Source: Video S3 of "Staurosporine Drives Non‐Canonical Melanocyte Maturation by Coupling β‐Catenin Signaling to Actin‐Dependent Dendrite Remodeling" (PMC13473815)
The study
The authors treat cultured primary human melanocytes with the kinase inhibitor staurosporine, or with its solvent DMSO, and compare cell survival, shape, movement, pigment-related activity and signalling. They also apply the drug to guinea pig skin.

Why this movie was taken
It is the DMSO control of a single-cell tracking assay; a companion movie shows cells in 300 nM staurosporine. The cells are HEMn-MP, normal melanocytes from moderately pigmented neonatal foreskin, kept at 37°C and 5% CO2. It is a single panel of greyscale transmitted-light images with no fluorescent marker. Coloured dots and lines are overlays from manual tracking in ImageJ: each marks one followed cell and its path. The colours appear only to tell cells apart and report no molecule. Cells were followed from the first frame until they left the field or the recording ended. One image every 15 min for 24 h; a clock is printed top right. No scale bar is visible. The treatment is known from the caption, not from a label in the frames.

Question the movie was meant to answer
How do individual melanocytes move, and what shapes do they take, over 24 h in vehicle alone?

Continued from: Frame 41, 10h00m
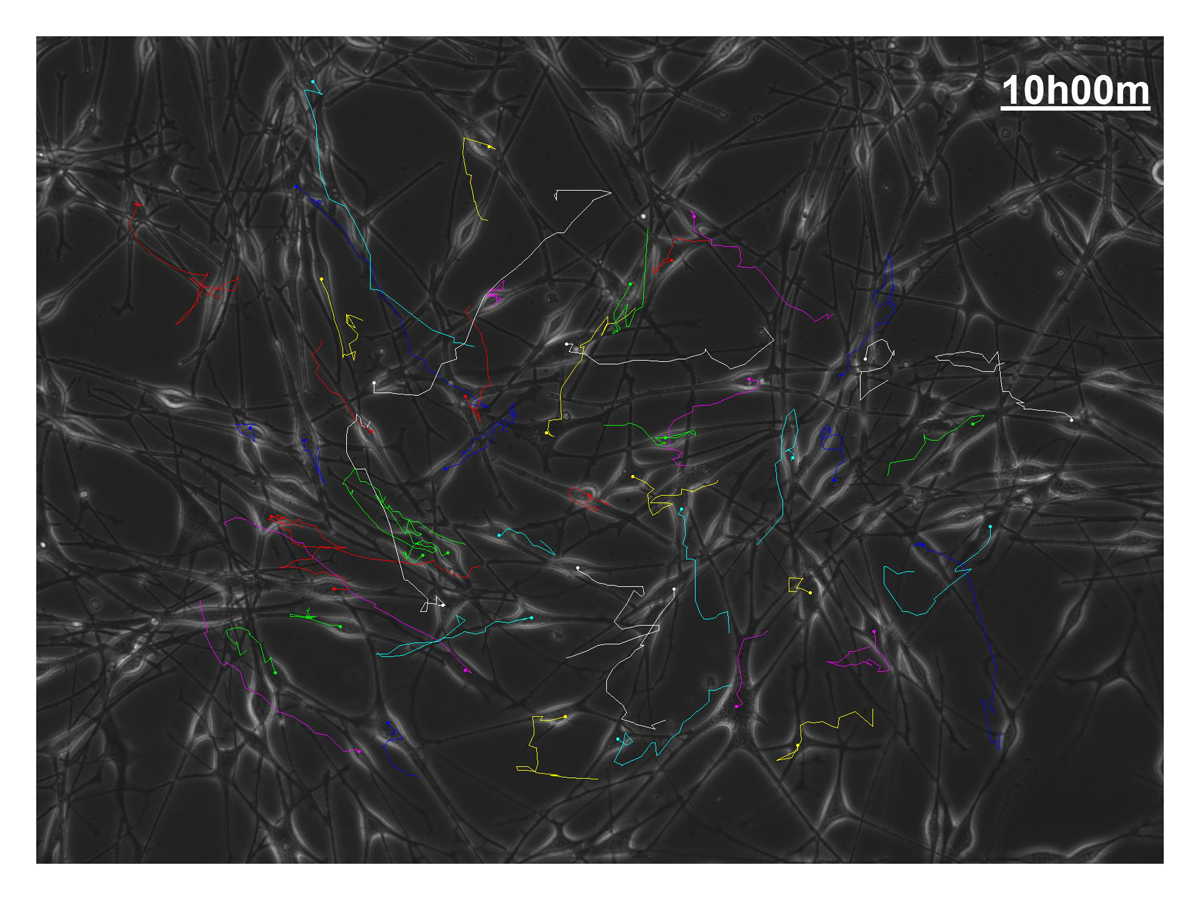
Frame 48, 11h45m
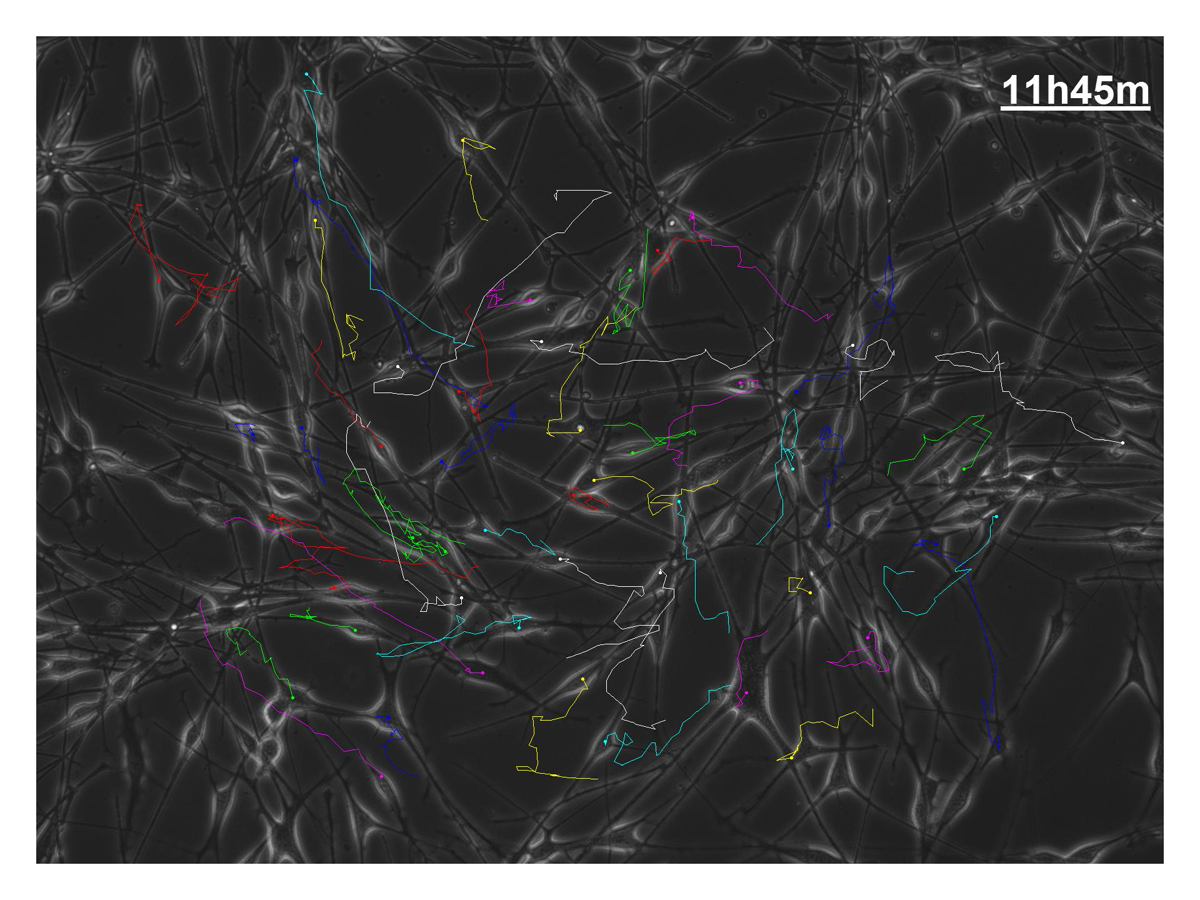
The vehicle culture keeps proliferating, and division now reaches a tracked melanocyte. Right of the central cluster, a spindle that still carried its marker at 10h15m is a bright sphere at 10h30m and two-lobed with small blebs at 10h45m. It has respread by 11h00m, as expected for cytokinesis; the marker then stays with an elongated cell, probably a daughter, which slides on along its axis by 11h45m. Part of this path therefore records division rather than crawling.

At left, a sphere at 10h45m becomes two touching daughters at 11h00m, which stay round through 11h30m, then flatten and lengthen along existing processes by 11h45m. Re-adhesion here takes about 45 min, probably as daughters reuse aligned contacts. A second melanocyte, at lower left, contracts around 11h15m, is a bright sphere at 11h30m and by 11h45m is two rounded bodies along a line of processes, which fits rapid cytokinesis.

Elsewhere melanocytes still alternate runs with parking. The cell that stalled at the upper-left hub retraces its route, so the hub reversed rather than trapped it. The outward leader barely moves while its follower creeps on, which argues against the two being mechanically coupled.

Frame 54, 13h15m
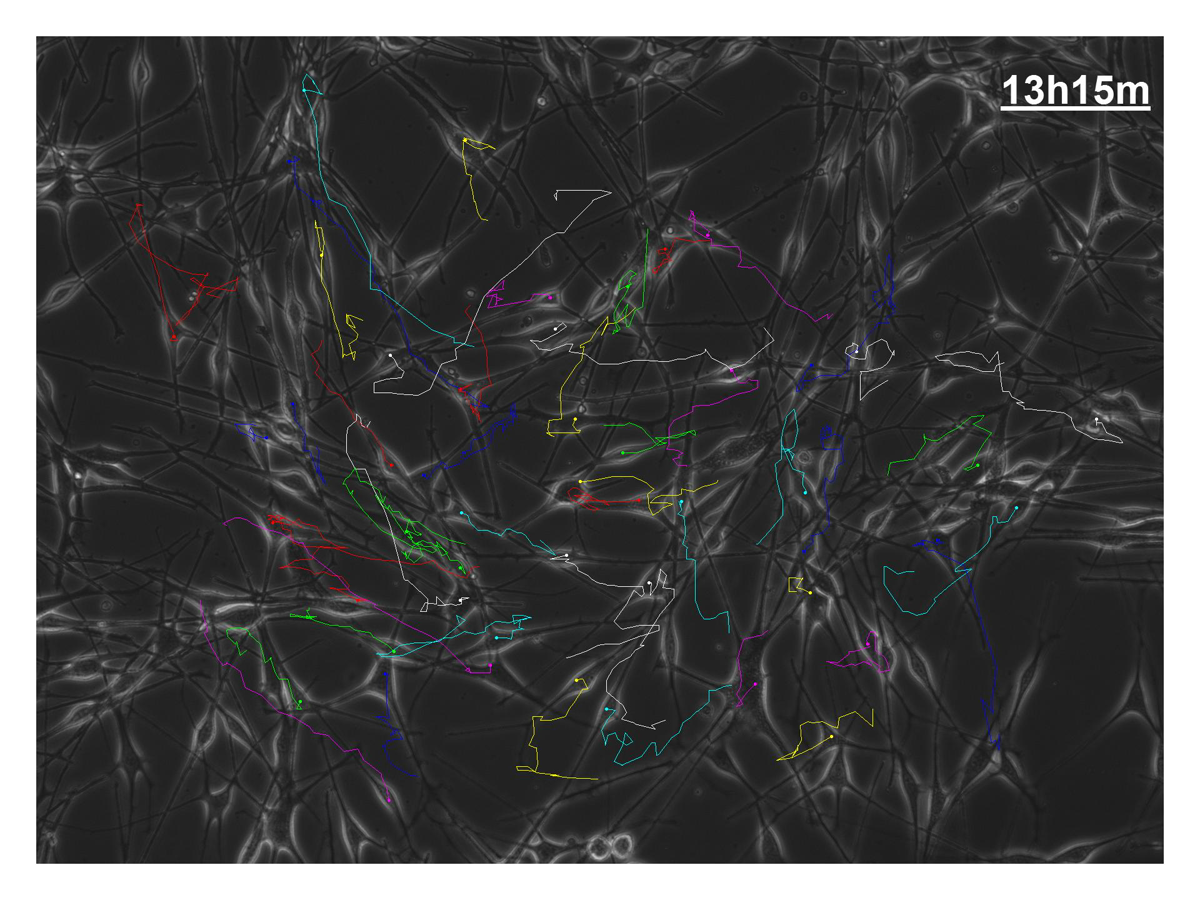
The melanocytes keep cycling through division while most tracked cells make only short, often reversed moves. The two bodies at lower left flatten by 12h00m and blend with elongated cells by 12h15m, as expected for daughters. At the left edge another pair of round daughters is visible at 12h15m, but they recover unequally: the upper has lost its sphere by 12h30m, while the lower stays round through 12h45m and flattens only around 13h00m. Sisters can therefore re-adhere at different rates, perhaps because they inherit or find different contacts.

Near the lower edge a rounded cell is already waisted at 12h30m. By 12h45m one part stretches along a process while the other remains compact, and by 13h15m the compact one has also become slender at the field edge, so a second unequal division is likely. A neighbour farther along that edge, round at 13h00m, becomes two equal, touching bodies at 13h15m, as in cytokinesis.

Movement is mainly retracing. The outward leader backs up slightly, and cells at far right and lower right reverse along recent paths. A long-confined cell in the middle slides out along its axis. Probably dominance shifts between opposite protrusions, so these cells move often but gain little net distance.

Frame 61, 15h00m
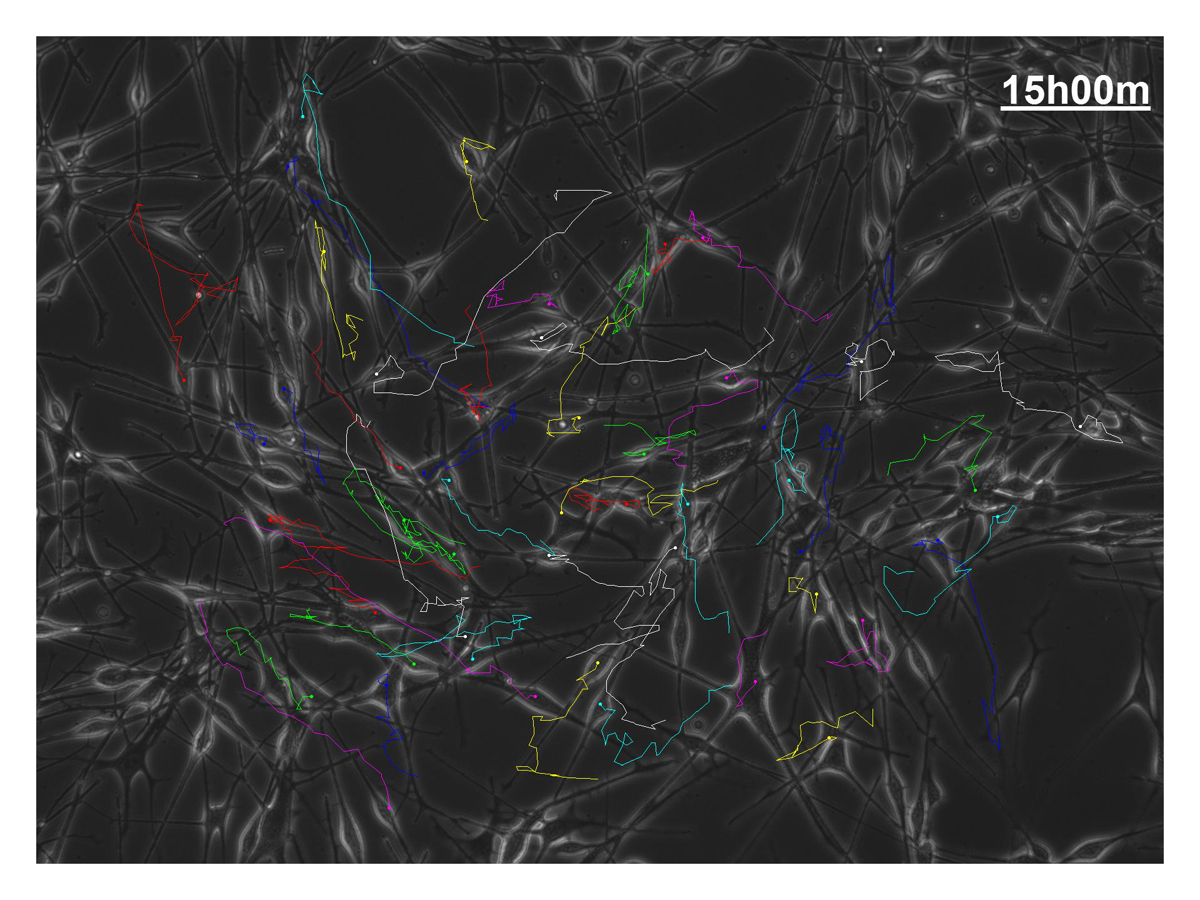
Another tracked melanocyte divides. A cell in the middle rounds into a bright sphere by 13h30m and becomes two lobed bodies at 13h45m, probably cytokinesis with cortical blebbing. By 14h00m one has flattened while the tracked one is still partly round; it then spreads as a broad, ragged sheet and shifts away, so its path mixes division with crawling.

At lower left, a thick spindle gives way to clustered round bodies at 13h30m that have largely respread by 13h45m, another probable division. At the lower edge a sphere at 14h00m is two touching bodies at 14h15m and 14h30m. The upper flattens first, while the lower is still round at 14h45m and partly round at 15h00m. A sphere beside the right-hand cluster at 14h30m becomes two bodies by 14h45m, and both have lost their round outline by 15h00m, so that cell most likely divided too. These rounded phases fit temporary adhesion release, then reattachment that is quick in some daughters and slower in others.

Migration remains slow and uneven: the outward leader backs up further while its follower stays parked, supporting their independence. A cell at left continues outward, and one below the left bundle advances along processes.

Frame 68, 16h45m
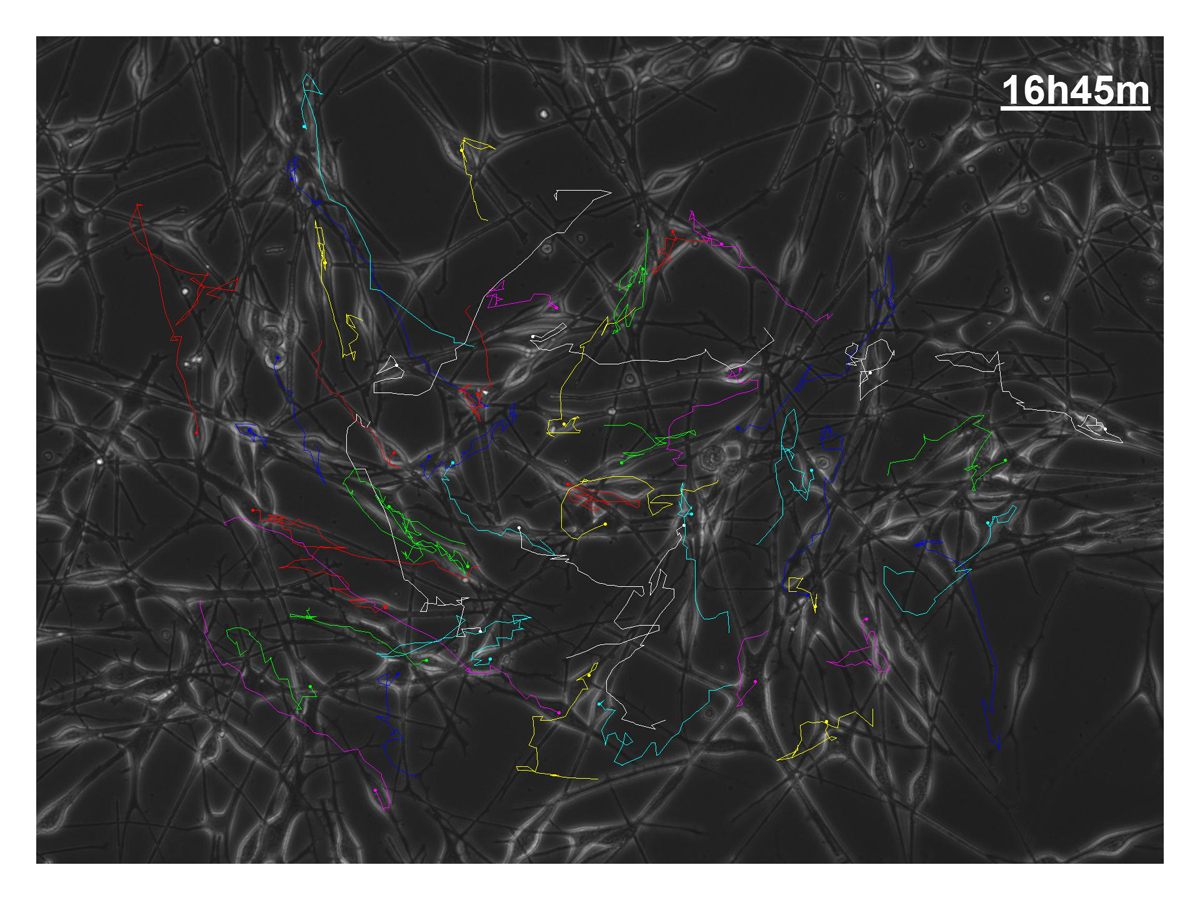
A further tracked melanocyte divides. In the left bundle a spindle thickens by 16h00m, is one bright sphere at 16h15m and two equal, touching daughters at 16h30m, whose outlines are softening at 16h45m. The marker stays with the lower daughter, so its last steps record rounding and cytokinesis rather than crawling.

Just below, a thick cell is a sphere at 15h45m and two touching round bodies by 16h00m. One flattens by 16h15m and both blend into elongated shapes by 16h45m, so sisters re-adhere at different rates. A similar pair at lower left at 16h00m has largely respread by 16h30m. Right of centre, a broad, granular, well-spread cell rounds into a large sphere by 16h00m and is two round daughters at 16h15m; one has flattened by 16h45m while the other is still round. Even very flat cells therefore give up their adhesions to divide. Four divisions this close in time could reflect loosely shared cycle timing, but chance is equally possible.

Migration is otherwise unchanged: the cell at far left continues outward, one below the left bundle advances along processes, and the outward leader backs up only slowly.

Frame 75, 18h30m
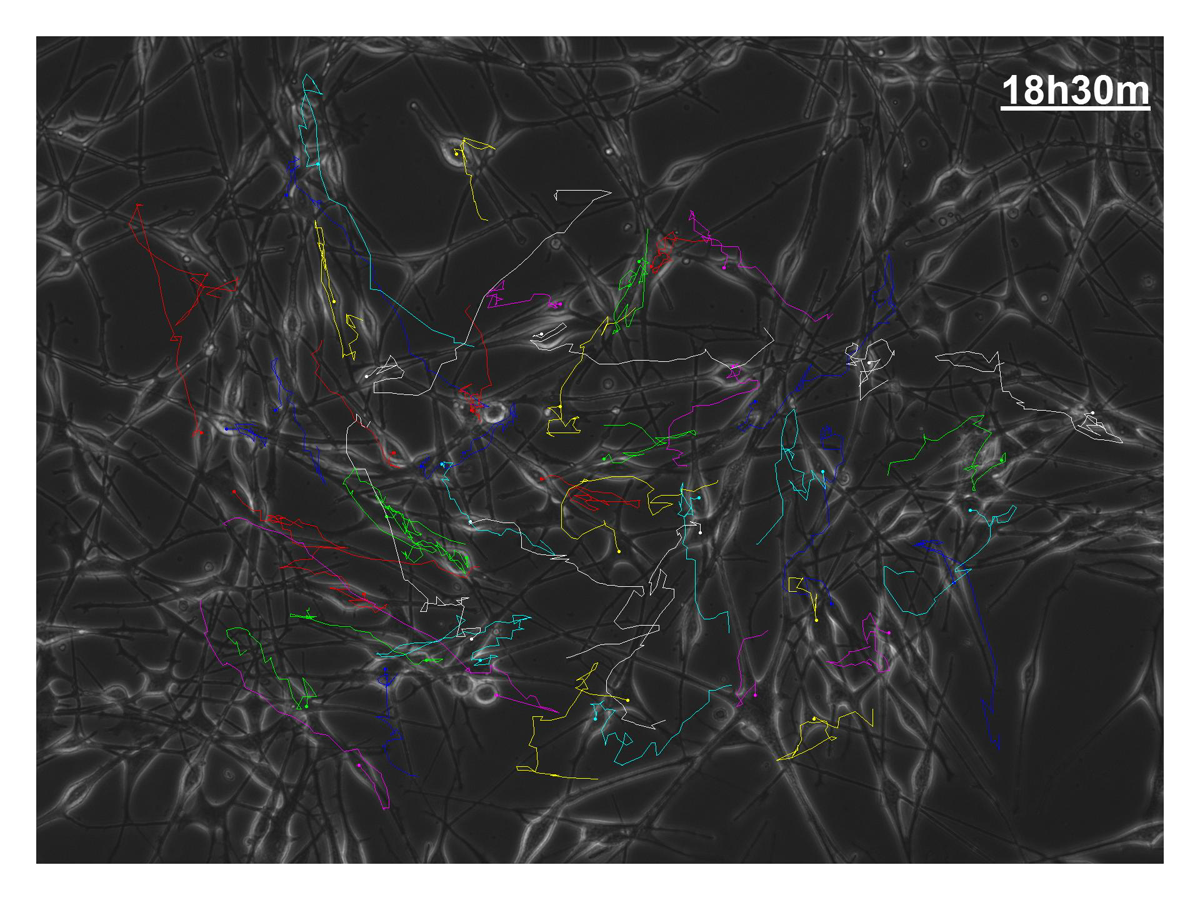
Division now reaches several tracked melanocytes. The one that had been advancing below the left bundle pulls in its shape and is a bright sphere by 18h15m. At 18h30m two touching round bodies lie farther back along its path, and the sphere is gone. They are most likely its daughters; with mitotic adhesion loosened, retraction fibres could have drawn the cell back or it could have drifted, so this step is not crawling. The wide spacing leaves some doubt about identity.

The outward leader is a sphere at 17h15m–17h30m and two adjoining daughters at 17h45m, which have flattened by 18h00m; the marker stays with the one lying back toward its old route. At lower left, a round cell at 17h30m becomes two touching bodies by 18h00m.

Beside the upper-centre crossing, a spindle thickens and blebs by 18h00m and a sphere stands there from 18h15m. It is about as small as daughters elsewhere, so a division with an unresolved sister is possible, as is contraction. The upper-centre tracked cell has just become compact while keeping a long process, so contraction and early mitosis both remain possible.

Between divisions, motility is still episodic: one cell slides toward the left bundle, then parks after about 18h00m.

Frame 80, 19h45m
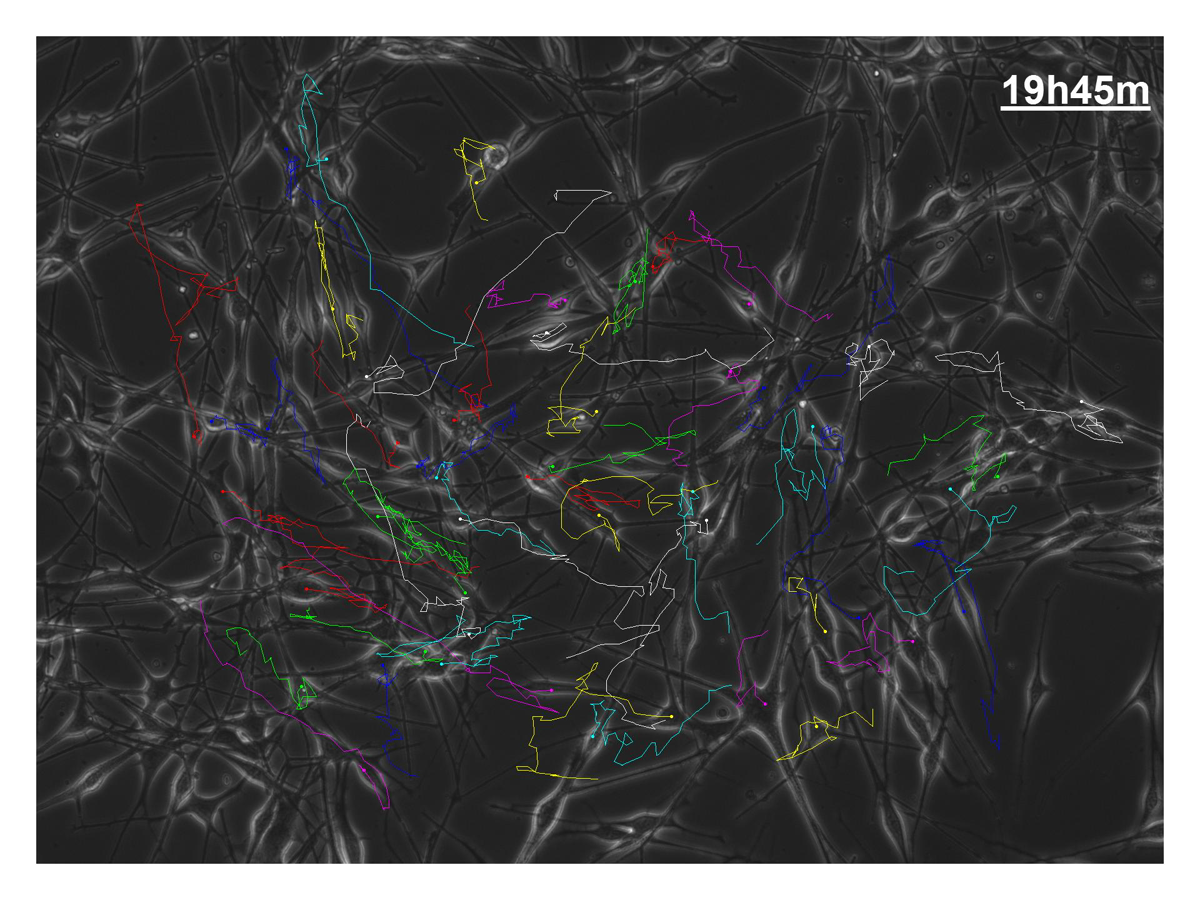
The upper-centre tracked melanocyte's compaction, which I left open, was mitotic entry. It becomes a bright sphere at 18h45m, a knobbly mass at 19h00m and two touching daughters at 19h15m. The knobbly stage fits cortical blebbing as actomyosin pinches the cell. The daughters differ by 19h45m: the upper still has a rounded, bright edge, while the tracked lower one has flattened, supporting unequal re-adhesion between sisters.

In the left bundle, another tracked cell is a sphere at 18h45m, two knobbly bodies at 19h00m and respread by 19h30m; the marker then follows one elongated daughter, which is already moving off by 19h45m. Near the right-hand cluster a cell rounds at 18h45m–19h00m, is two round daughters at 19h15m and 19h30m, and both have flattened by 19h45m, a third clear division. The paired bodies at lower left have also flattened. The sphere beside the upper-centre crossing only dims and shrinks after 19h00m, without clear daughters.

Migration remains short and reversible: one cell retraces its route back toward the upper-centre crossing, while the outward leader stays nearly parked. Division still interrupts motility only briefly.

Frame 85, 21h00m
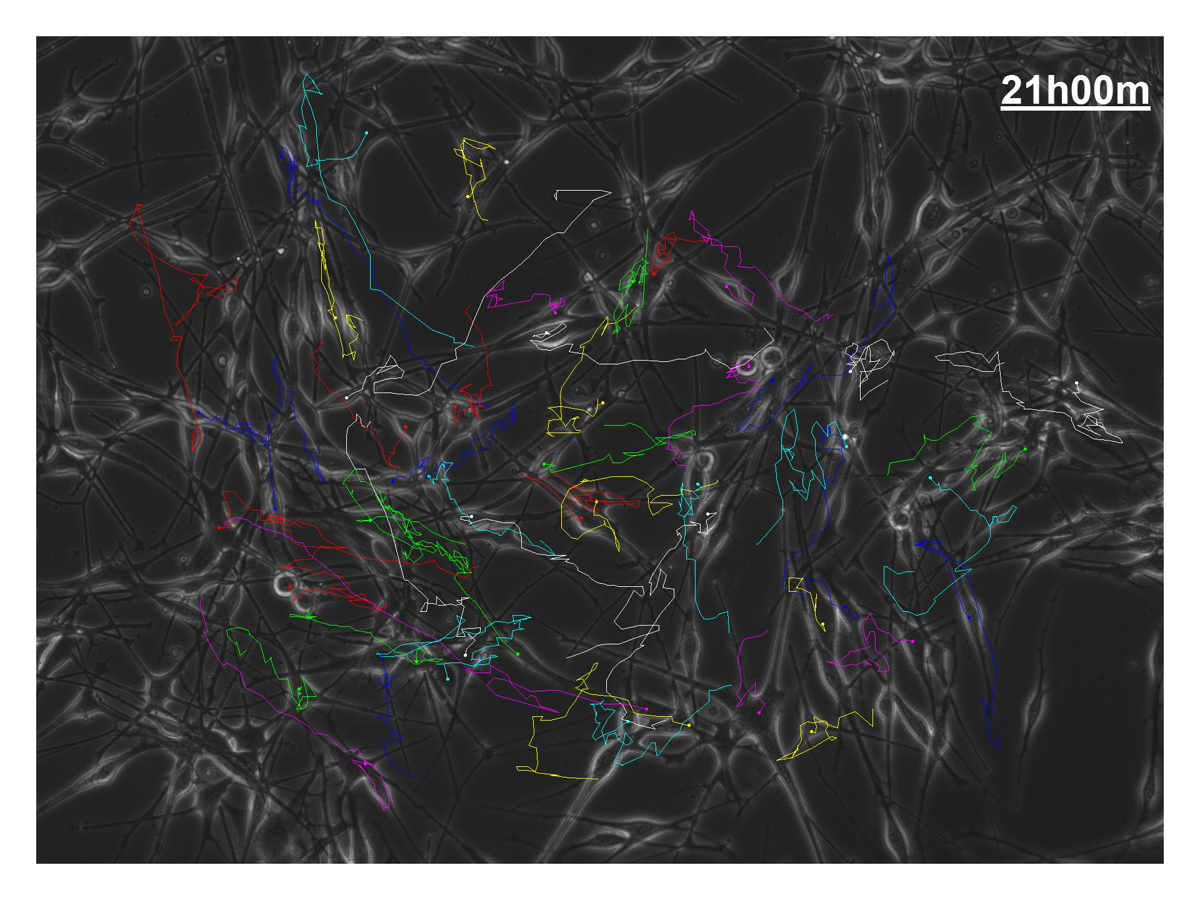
Mitosis now involves several melanocytes at once, so this vehicle culture is still cycling late in the recording. Right of the centre, a tracked cell thickens by 20h15m, is round at 20h30m, a blebbing oval at 20h45m and two touching round daughters at 21h00m. Beside the right-hand cluster a sphere at 20h30m is two equal daughters at 20h45m; one has already lengthened by 21h00m while its sister is still round. At left another tracked cell is a sphere at 20h30m–20h45m and a touching pair at 21h00m. In the lower left bundle a round cell at 20h15m becomes paired bodies by 20h45m that have lost their round outlines by 21h00m.

Just below the first division, a sphere at 20h15m is a knobbly mass at 20h30m, then one small round body beside a flattening sister from 20h45m. The late upper-centre daughter has largely flattened by 20h15m–20h30m, so unequal re-adhesion is only a delay. Five divisions within an hour may reflect shared cycle timing or chance.

Meanwhile, the daughter tracked from the earlier left-bundle division runs steadily out of that bundle and another cell advances along lower processes, while many others barely move. Migration and division thus continue side by side, and a daughter can migrate soon after it re-adheres.

